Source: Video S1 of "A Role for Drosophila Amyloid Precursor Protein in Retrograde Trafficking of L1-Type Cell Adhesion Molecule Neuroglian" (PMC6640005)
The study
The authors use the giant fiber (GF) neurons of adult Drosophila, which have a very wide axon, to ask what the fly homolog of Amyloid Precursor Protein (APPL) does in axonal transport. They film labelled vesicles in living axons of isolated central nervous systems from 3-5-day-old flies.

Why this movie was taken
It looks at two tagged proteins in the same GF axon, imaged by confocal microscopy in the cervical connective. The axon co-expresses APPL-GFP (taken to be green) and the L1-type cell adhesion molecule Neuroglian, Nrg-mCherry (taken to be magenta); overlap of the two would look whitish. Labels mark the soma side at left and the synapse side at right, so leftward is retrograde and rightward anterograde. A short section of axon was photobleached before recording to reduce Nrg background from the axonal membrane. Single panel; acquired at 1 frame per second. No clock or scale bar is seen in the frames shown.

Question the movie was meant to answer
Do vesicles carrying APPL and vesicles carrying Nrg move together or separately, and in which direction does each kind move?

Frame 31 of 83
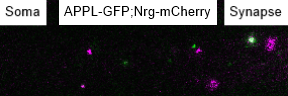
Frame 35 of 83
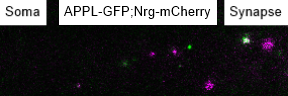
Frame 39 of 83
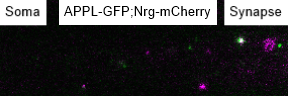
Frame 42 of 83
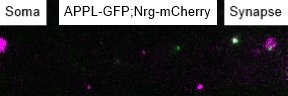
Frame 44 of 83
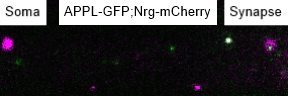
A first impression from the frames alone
Different retrograde cargoes pause at the same axonal spot tens of seconds apart. Seen: the APPL vesicle that stops and restarts sits at about 66% of the stretch for frames 33-40. The older APPL/Nrg body later follows almost the same lateral path and parks at about 65% for frames 68-77. The late retrograde APPL punctum stops at about 63-64% in frames 80-83, and the compact Nrg vesicle loses speed at about 61-63% in frames 33-35. Another fast APPL punctum crosses the zone around frame 35 without stopping. Inference: a local feature such as a microtubule end, microtubule crossing, MAP patch or docked organelle could make retrograde cargo pause on some tracks only. The notes attribute pauses to each vesicle's own motors; repeated stopping in one place points to the track as well. The dim body carrying both labels lingers in the same zone and could itself be the obstacle.

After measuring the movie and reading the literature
Two axonal vesicles stop at one spot
In one fly giant-fibre axon, two of four backward-moving vesicles that crossed the same point stopped there about half a minute apart, but with only two stops and frequent pauses elsewhere the movie cannot tell a fixed obstacle from chance.

The test that would settle this, many passes on one path with the microtubules or docked organelles labelled, cannot be run on this material. What follows separates what is seen from what is untested.

Seen. Of the four cargoes named by the first reader, two stop at one place: an APPL-only vesicle in frames 33-39 and the bright APPL/Nrg body in frames 68-73. Both are at 65.7% of the stretch, less than one pixel apart along the axon by any measure used and 1.8 pixels across it. Of four tracked cargoes crossing that point in the upper band, two stop and two pass in a single frame. The late APPL punctum stops 13-15 pixels to the side, in another lane. The compact Nrg vesicle does not pause; it slows for about two frames further on, where it meets the dim double-labelled body.

Against a special site. Pauses occur from 21% to 92% of the field. Pooled over seven tracks, they gather no more than shuffled pauses do (p=0.23-0.64), nor in the upper lane alone (p=0.37-1.0). With all pauses of at least four frames counted, a green/bright match this close arises in 8-25% of shuffles. Dwell profiles of the four other upper-lane pairings that include either stopping vesicle show no correlation (r=-0.16 to -0.02), and the combined tests give p=0.086 and 0.14.

For a special site. The dwell profiles of the two stopping vesicles correlate (r=0.71, p=0.018, one of six pairs). Restricting to stops of six or more frames makes the tight match unlikely by chance (p=0.01-0.05), but that cut-off was tried afterwards, and with a 2-pixel tolerance p=0.07-0.15. Fig. 1D hints at a second shared slow point near 54%, read by eye.

Obstacle. The dim body lay against the bright one during part of the second stop, but was about 15 pixels away during the first, so it cannot explain both.

Other movies. Zero of five gave a convincing repeat. Three had raw excesses of same-site pairs that I attribute to flickering static vesicles or crowding.

Known. Fig. 1D plots the kinks without comment. Vesicles pausing at, and traversing, fixed axonal positions is established in C. elegans and attributed to microtubule ends. Slow retrograde Nrg vesicles in this axon are known to vary in speed.

Verdict. Shown: two stops at one point in one axon. Untested: why. Chance among frequent pauses is slightly favoured (about 50%) over a local track feature (about 35%); neither is excluded.

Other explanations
(1) Local track feature (polymer end, MAP patch, or unlabelled docked organelle; not separable here), about 35%. For: the two long stops on the shared path coincide (p=0.01-0.05 for stops of at least 6 frames); r=0.71; possible second shared slow site at ~54%; precedent at microtubule ends, where some vesicles pause and others traverse. Against: 2 of 4 crossings do not stop, pooled tests are not significant, only two stops, nothing labels the track.

(2) The dim APPL/Nrg body as obstacle for both stops, about 5%; as contributor to the second only, plausible and included in the leading reading. For: it lies against the bright body at frames ~63-71, and compact Nrg slows as it meets it (1 event, ~2 frames). Against: it was ~15 px away during the green stop, and the bright body stayed at 187-189 to frame 77 after it left.

(3) Drift or frame artefact, <3%. Other bodies keep moving during both stops; no repeated frames.

Remainder (~7%): other unlisted causes, such as a depth or membrane feature.

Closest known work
Nearest: PMC7873188 (opened at passages). Synaptic vesicle precursors in C. elegans DA9 pause at and traverse the same x-positions in both directions, attributed to microtubule ends; each site needed ≥10 traversals and ≥5 pauses and was compared with random positions. Same: different vesicles stop at one axonal point, others pass. Differs: cargo, neuron, animal, and numbers (2 stops in 4 crossings here). What would be left as new: only the setting (adult fly giant fibre, retrograde APPL and APPL/Nrg cargo), and only if the site were proven.

PMC5570280 (opened at passages): same axon; bright slow retrograde Nrg vesicles often change velocity, fast ones are steadier; no pause positions in the passages read.

PMC10645962 (opened at passages): traffic jams and blocked roads at cytoskeletal intersections; cultured cells.

PMC5877605 (opened at passages): fly axonal vesicles and Tau; cites motors pausing or reversing at Tau patches; no shared sites in the passages read.

PMC6669925 (abstract only): actin patches position dendritic lysosomes.

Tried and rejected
An automatic re-pause detector found the visible pair (main green: 6 raw pairs vs 1.9, p=0.01; 2 clean), but the second clean pair (x~128, y=62) is probably one wandering body. Main magenta gave 20 raw pairs vs 8.9 (p=0.003), only 1 clean, at a static body at the left edge. These raw excesses were rejected as flicker. A first version failed with no detections through a filter error. A departure at ~66% before the movie starts (figure kymograph) was dropped because its lateral position is unknown.

